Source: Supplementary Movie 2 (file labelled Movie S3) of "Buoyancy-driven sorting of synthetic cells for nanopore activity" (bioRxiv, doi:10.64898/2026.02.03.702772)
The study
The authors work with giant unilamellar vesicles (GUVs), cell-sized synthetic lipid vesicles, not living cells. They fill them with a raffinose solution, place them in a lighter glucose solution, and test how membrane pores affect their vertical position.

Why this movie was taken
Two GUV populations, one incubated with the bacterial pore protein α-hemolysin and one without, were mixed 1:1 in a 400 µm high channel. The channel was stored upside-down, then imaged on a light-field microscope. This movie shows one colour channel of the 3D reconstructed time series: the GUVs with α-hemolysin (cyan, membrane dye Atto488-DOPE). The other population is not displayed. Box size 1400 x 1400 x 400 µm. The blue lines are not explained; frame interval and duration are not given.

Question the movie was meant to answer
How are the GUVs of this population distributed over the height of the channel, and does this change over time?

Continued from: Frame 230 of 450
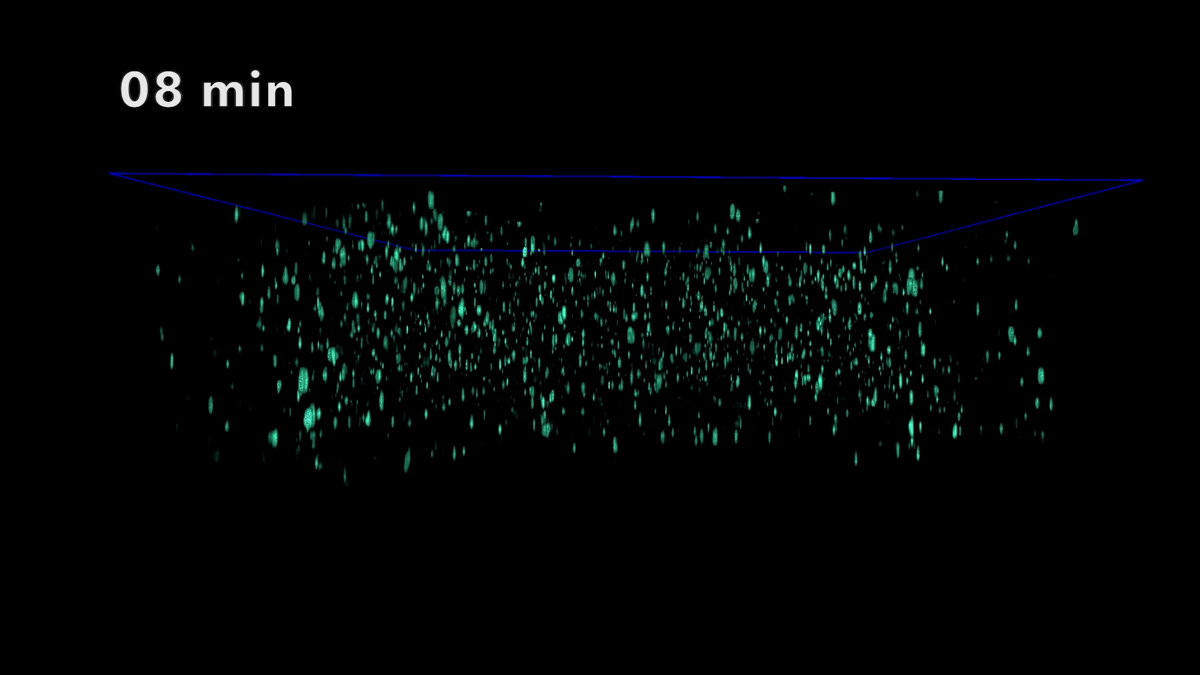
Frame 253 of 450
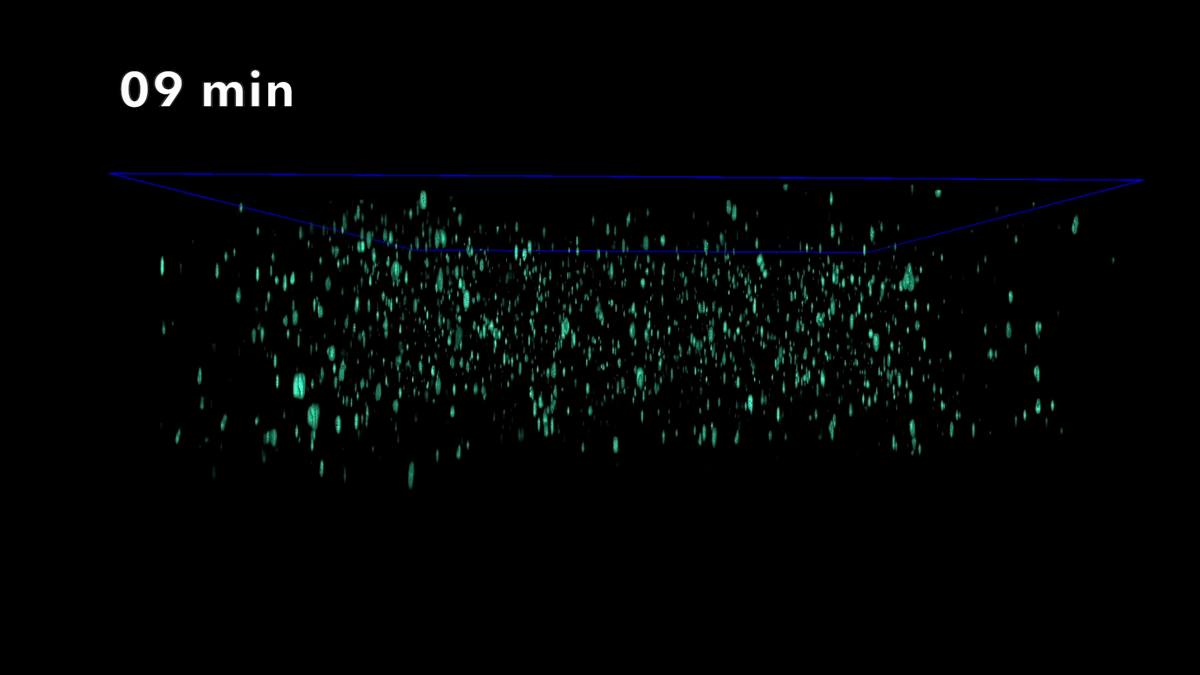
The α-hemolysin vesicles stay suspended across the channel height at 09 min. No front descends and the floor gains no layer, so most membranes still behave as if raffinose–glucose exchange has removed their excess density.

Two exceptions are informative. In the mid-upper channel near one side, a fairly large, dim vesicle sinks steadily while two large neighbours beside it hold their level, until it can no longer be followed. Near the bottom, the vesicle that emerged earlier keeps sinking. It shifts slightly inward, whereas approaching the viewer should carry it outward, so perspective alone explains this poorly. Both also carry the pore-free dye, strongly in the dim one, so they are probably pore-free or mixed membranes still holding raffinose. The lower one approaches the height at which pore-free vesicles already rest in the companion channel, showing where truly heavy vesicles end up.

At the outer edge, a small vesicle rises as the one beside it barely moves, consistent with weak upward flow. Of the large pair lower down, the upper slips only slightly toward its level companion, so its excess density must be small.

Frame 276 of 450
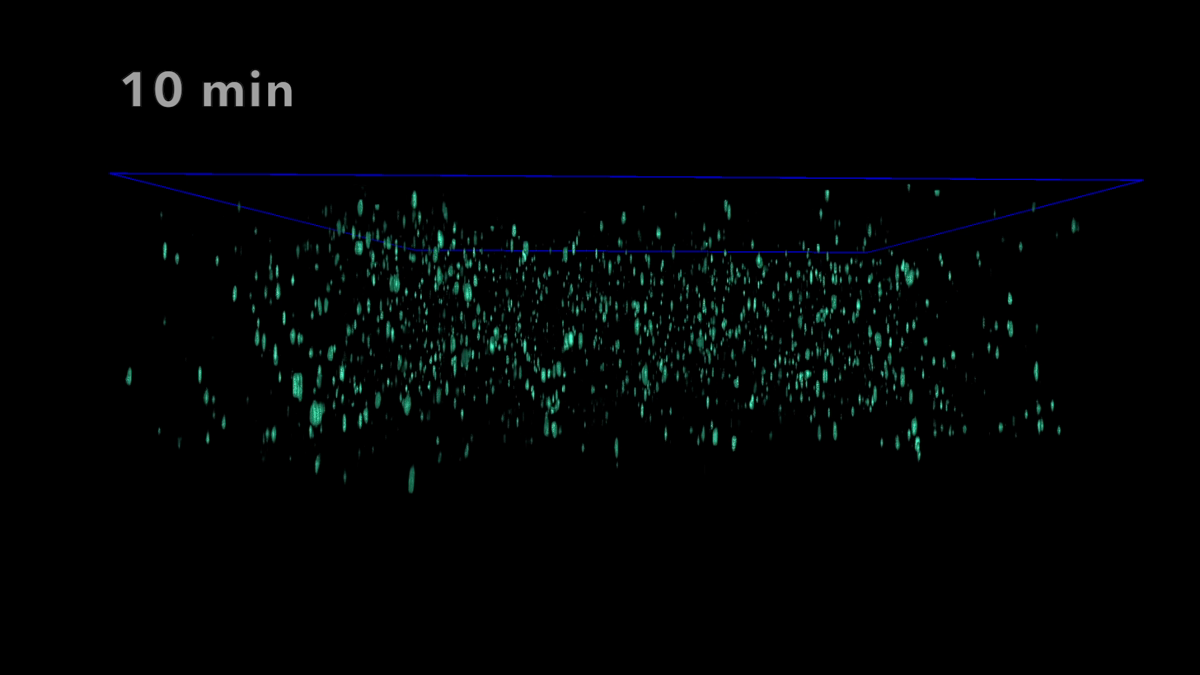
The α-hemolysin vesicles still span the channel height as the clock passes from 09 to 10 min, with no descending front or growing floor layer. Most have therefore probably lost nearly all their excess density through raffinose–glucose exchange.

Just below the ceiling near one side, a vesicle first shows only a cut-off lower end, then progressively more of its outline as it descends. It probably entered from above the imaged volume and is still heavy, though a local downward flow could help. Most of the clear sinkers in this interval also carry the pore-free dye, so being heavy need not mean that treated vesicles lack pores. A similarly large vesicle nearby drifts sideways but keeps its height, suggesting near density match. Near the bottom, the double-labelled vesicle followed earlier slows almost to a stop beside the resting pore-free ones, so it has probably reached the floor.

The large pair now holds level, making the upper one's earlier slip more likely weak flow than retained raffinose. At the outer edge, two neighbouring vesicles rise, consistent with the continuing circulation.

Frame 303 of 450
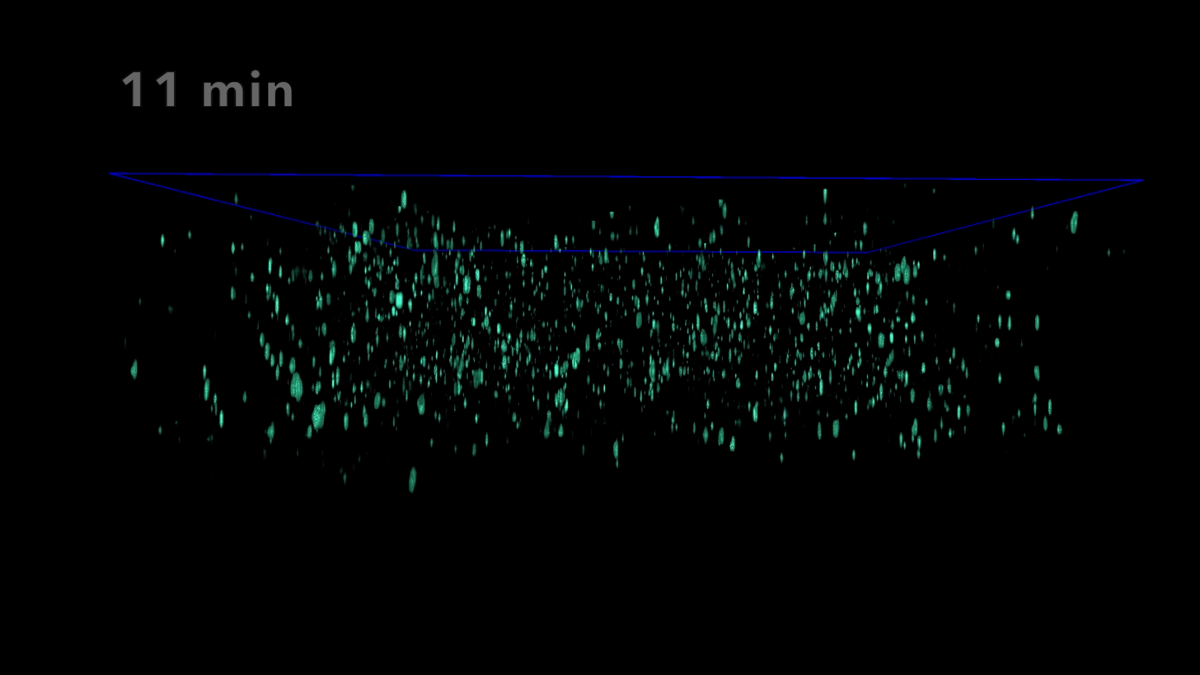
The α-hemolysin vesicles stay suspended throughout the channel as the clock reaches 11 min, with no descending front or growing floor layer. Most therefore still behave as if raffinose–glucose exchange has removed nearly all their excess density.

In the upper half near one side, a large vesicle sinks steadily while a similar one beside it rises slightly, so the first passes from above to below its neighbour's level. Lower in the same area, a large, dim vesicle also falls steadily, while another large one drifts sideways without losing height. About two thirds of the clear sinkers, including the dim one, also carry the pore-free dye and are probably pore-free or mixed membranes. One bright sinker in the upper half shows only the treated dye; it is a better candidate for a treated vesicle that still keeps some raffinose, although flow at different depths could add to the contrast.

The low vesicle beside the floor now holds its position, probably resting there. The large pair also stays level, and small rises continue at both outer edges, consistent with weak circulation.

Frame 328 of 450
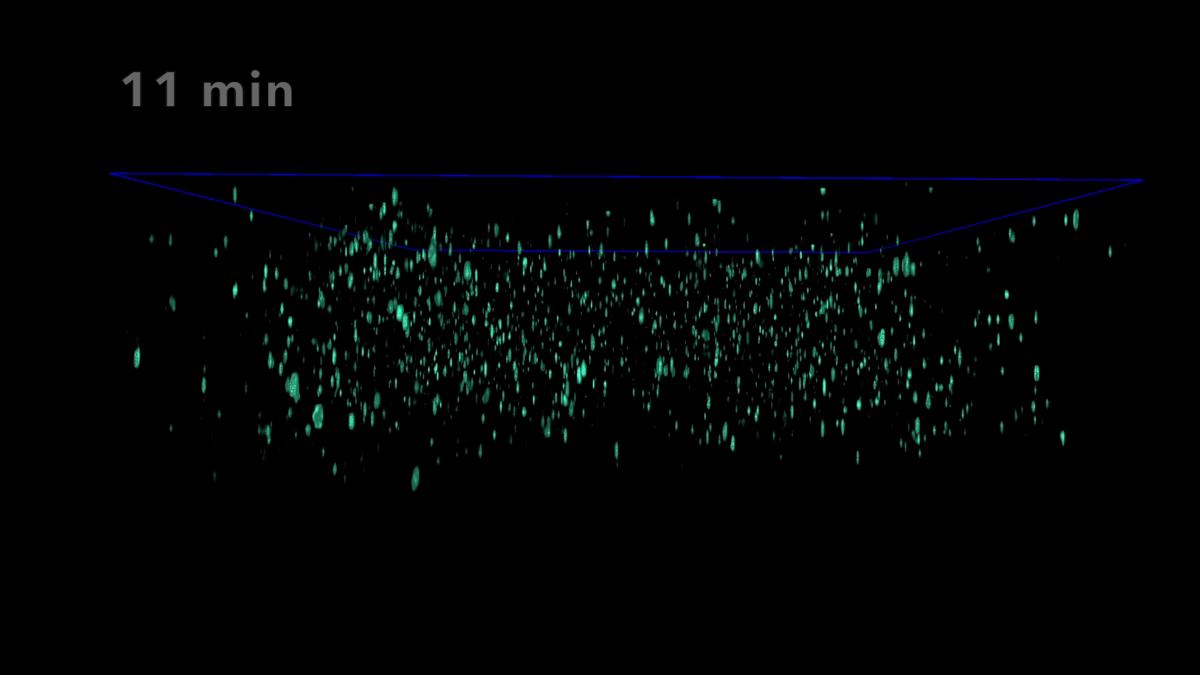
The α-hemolysin vesicles remain spread over the channel height within the eleventh minute, with no descending front or growing floor layer, so most still behave as if sugar exchange has brought them close to the outside density.

In the upper half near one side, a bright vesicle sinks steadily while two other large vesicles above it rise by a similar amount. Raffinose-loaded vesicles cannot float up through glucose, so weak flow probably lifts the risers, with perspective perhaps adding to it. The bright sinker carries only the treated dye. It may keep some raffinose behind few pores, but vertical flow inside the cloud makes its descent weaker evidence for that.

The large, dim vesicle lower down keeps falling without slowing, while a large neighbour drifts the same way sideways at constant height. Its signal coincides with strong pore-free dye, so it is more likely a pore-free or mixed vesicle than a treated one with too few pores, though chance overlap is harder to exclude in this crowded region. The large pair holds its level, and the lowest vesicle rests on the floor.

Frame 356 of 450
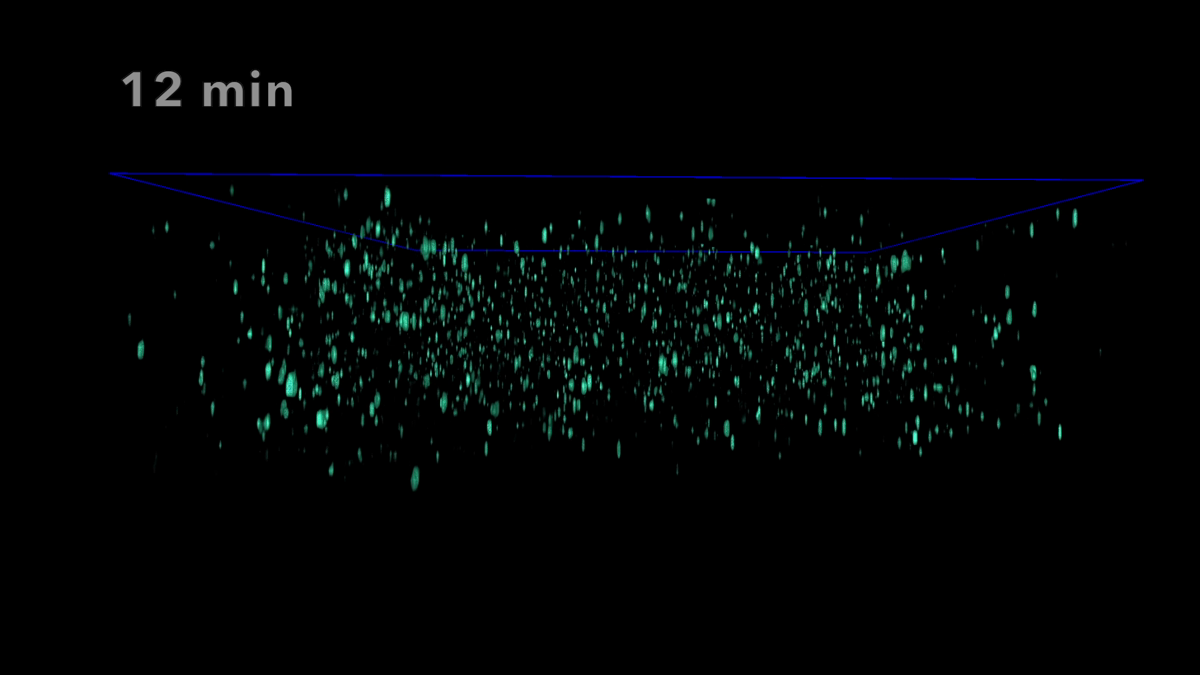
The α-hemolysin vesicles still span the channel height as the clock reaches 12 min. No front descends and no floor layer builds, so most remain nearly density-matched, as expected after raffinose–glucose exchange.

The large, dim vesicle in the lower half keeps sinking without clear slowing, while a similarly large one further out holds its height. It coincides with pore-free dye, as do about three quarters of the clear sinkers, so it is probably a pore-free or mixed vesicle still full of raffinose. The bright vesicle higher up, which shows only the treated dye, behaves differently: it descends until level with a close neighbour that hardly moves, and its descent fades towards the end. Slow sugar exchange could be removing its last excess density, but weaker local flow would look the same.

Above it, the two large vesicles continue to rise, one mainly late in this interval. This supports a weak, changing flow, since raffinose cannot make vesicles buoyant in glucose. The large pair keeps its level, and small rises continue at the outer edges.

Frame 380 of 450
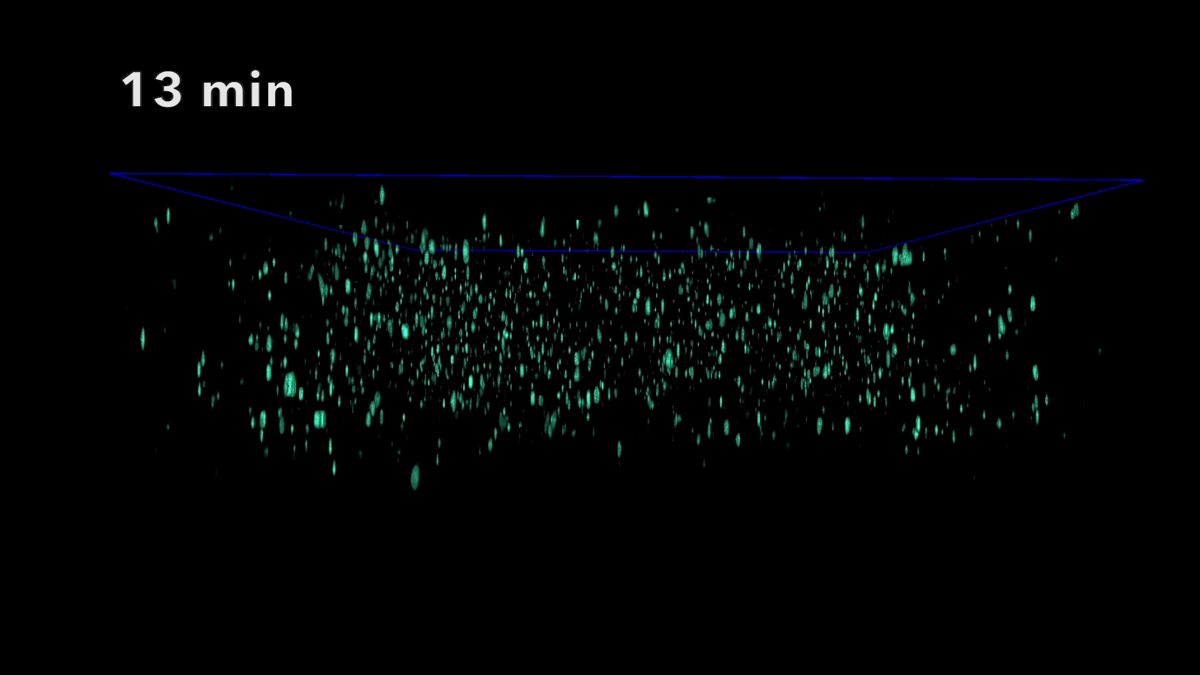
The α-hemolysin vesicles stay suspended throughout the channel as the clock reaches 13 min, still without a descending front or a floor layer. This duration is itself telling. With the study's isosmotic sugars, about 243 mM raffinose inside and 235 mM glucose outside, an intact vesicle 10 µm across should fall roughly 1.5 µm per second and cross the channel in four to five minutes. Most of the larger membranes here have therefore probably lost nearly all their raffinose excess; small ones would settle slowly in any case.

Upward movement is widespread: vesicles at one outer edge rise together, and one slightly further in rises too, while the opposite edge lifts less. Raffinose cannot drive this, so weak, uneven flow probably does. The large pair holds level.

Vesicles still sink near one side of the upper channel, and most of them also carry the pore-free dye. The bright treated-only vesicle keeps slipping downward as well, more slowly than at first, which fits a fading excess density or weakening flow. The large, dim sinker can no longer be identified confidently, so its fate is open.

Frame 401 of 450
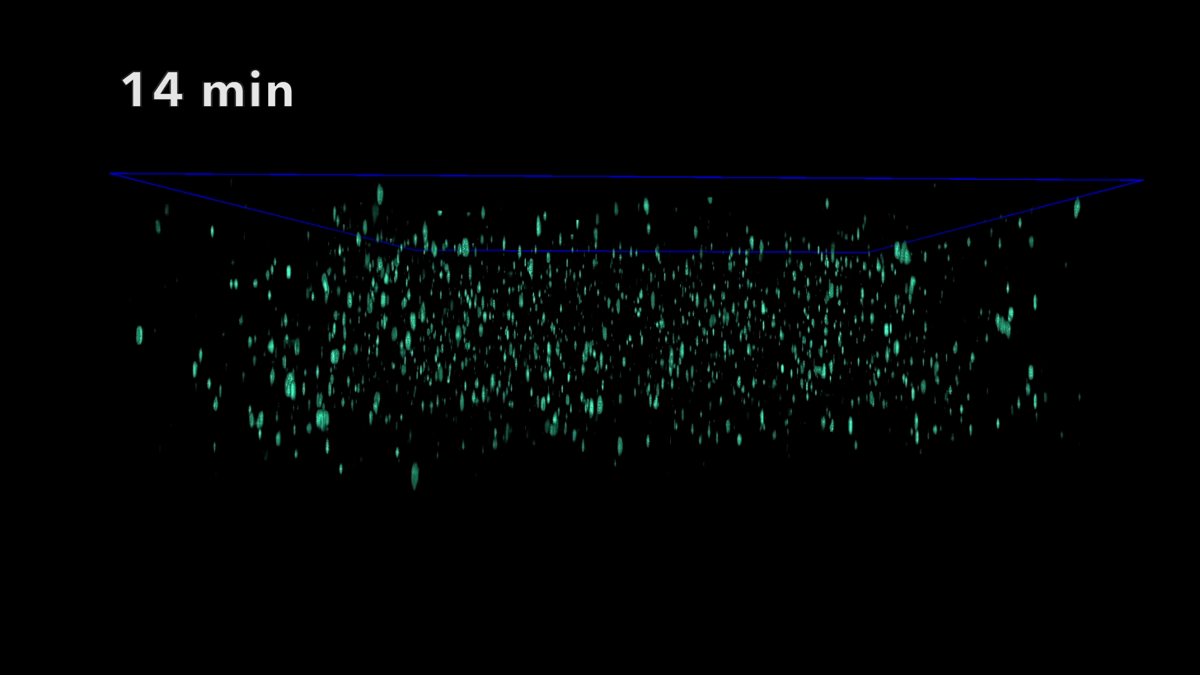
The α-hemolysin vesicles remain almost stationary in height as the clock passes from 13 to 14 min, with no descending front and no growing floor layer. Most have therefore probably lost nearly all their raffinose excess, and the balance persists.

A large vesicle just below the ceiling is a useful test, since even a small excess should make it sink, yet it holds its level. The large pair also stays put. Two vesicles in the upper half near the side edge overlap and then separate while remaining level, which fits sideways drift past each other better than fusion or division.

Close to them, a small vesicle rises slightly, as do two others further out, while a vesicle beside one of them barely moves. Weak, uneven flow probably lifts them, because raffinose–glucose exchange can bring vesicles only to neutrality. Some vesicles still sink near one side, mostly in the upper half, and about three quarters of the clear sinkers also carry the pore-free dye. Among vesicles with only the treated dye, almost none sinks clearly; the bright one at mid-height just creeps down.

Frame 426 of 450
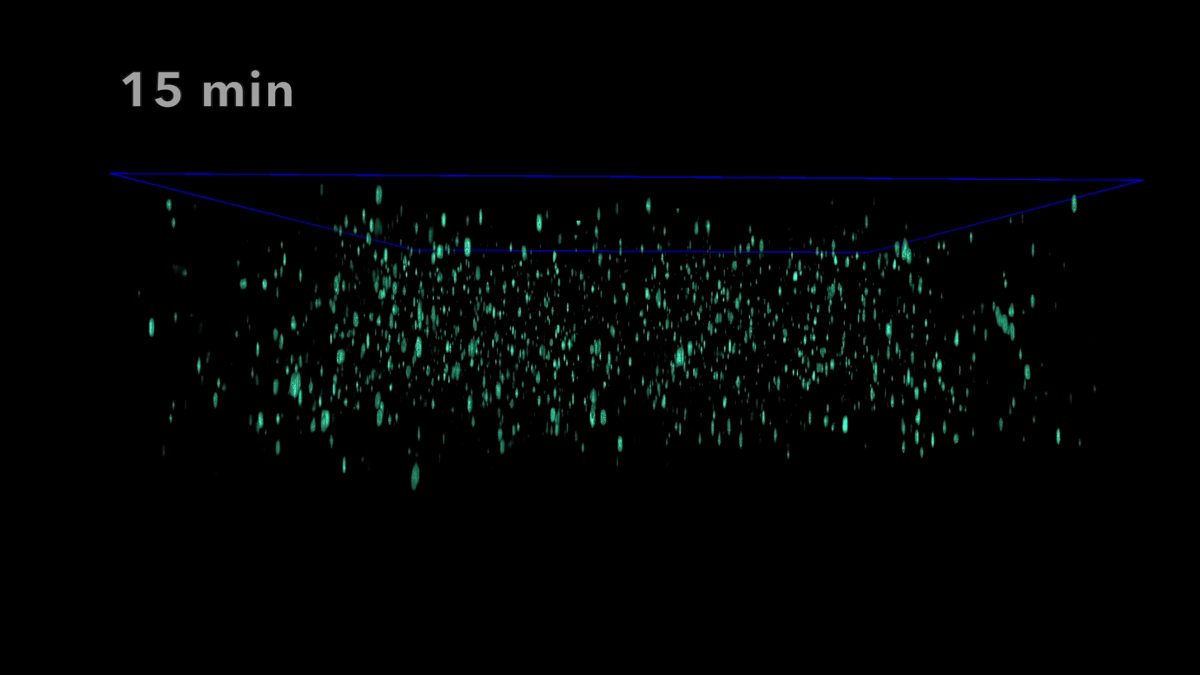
The α-hemolysin vesicles still span the channel height as the clock passes from 14 to 15 min. With no front descending and no floor layer, most have probably kept their density match since sugar exchange. The large vesicle below the ceiling and the large pair hold their levels, so even large membranes show little excess weight. The lowest vesicle also stays still, but it rests on the floor.

One bright vesicle at mid-height slips down slightly and steadily while a similar one just above it does not follow, as both drift sideways together. It shows only the treated dye, so a little raffinose may remain behind few pores, but a drop this small could also come from flow at a different depth. The faster sinkers nearby mostly carry the pore-free dye as well.

At one outer edge, vesicles drift inward and rise slightly, one mainly in the later half, again suggesting weak, changing flow. Near the opposite edge, a cluster of overlapping membranes rises a little and becomes more elongated. Its vesicles could be loosely attached or merely passing at different depths; fusion is not shown.

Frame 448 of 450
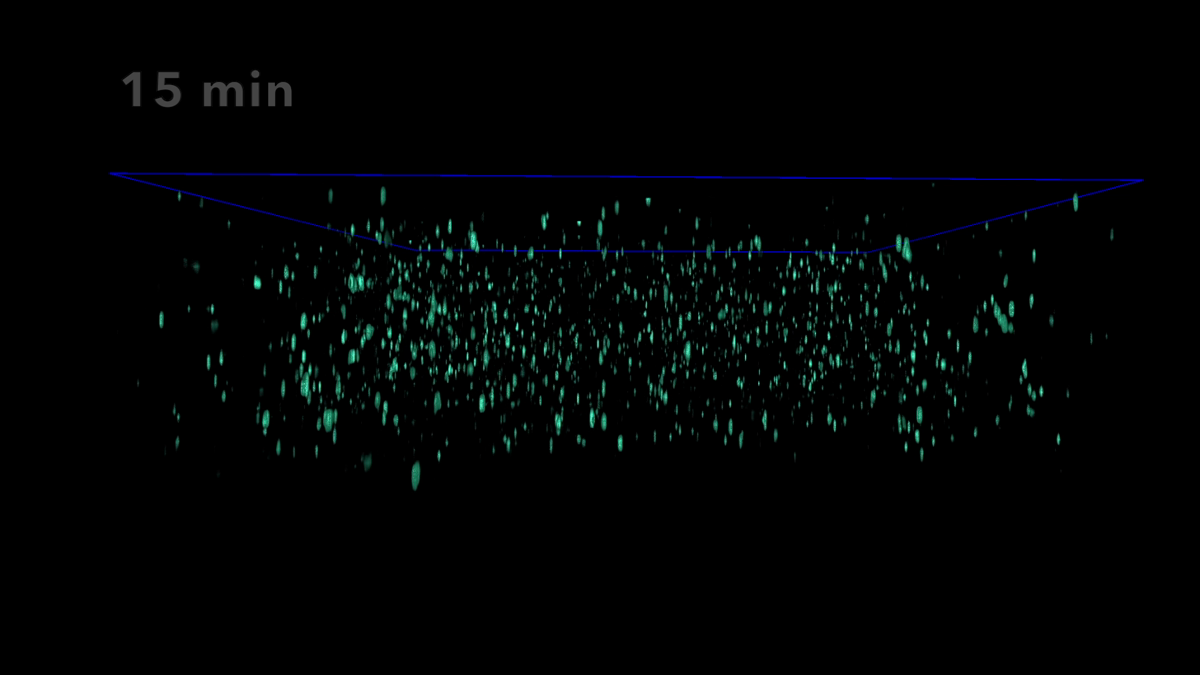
The α-hemolysin vesicles end the movie as they began it, suspended across the channel height without a descending front or floor layer after about 15 min. Large vesicles make the strongest case: the one below the ceiling and the large pair hold their levels, so they probably lost nearly all excess density by raffinose–glucose exchange. The upper one of the pair sank early in the movie and then stopped well above the floor, as expected if its pores finished the exchange during imaging. The pore-free population in the companion movie gains large vesicles at the floor, which supports a role for the pores, although many of its smaller vesicles also remain suspended.

At mid-height, the lower of two neighbouring large vesicles slips only very slightly, too little to separate retained raffinose from flow. Just below the ceiling, a bright vesicle rises late while its neighbour stays level, as do vesicles at one outer edge, again pointing to weak, uneven flow. In the elongated cluster near the opposite edge, the vesicle at the lower end repeatedly parts from the others and overlaps them again, which suits passing at different depths better than firm attachment.

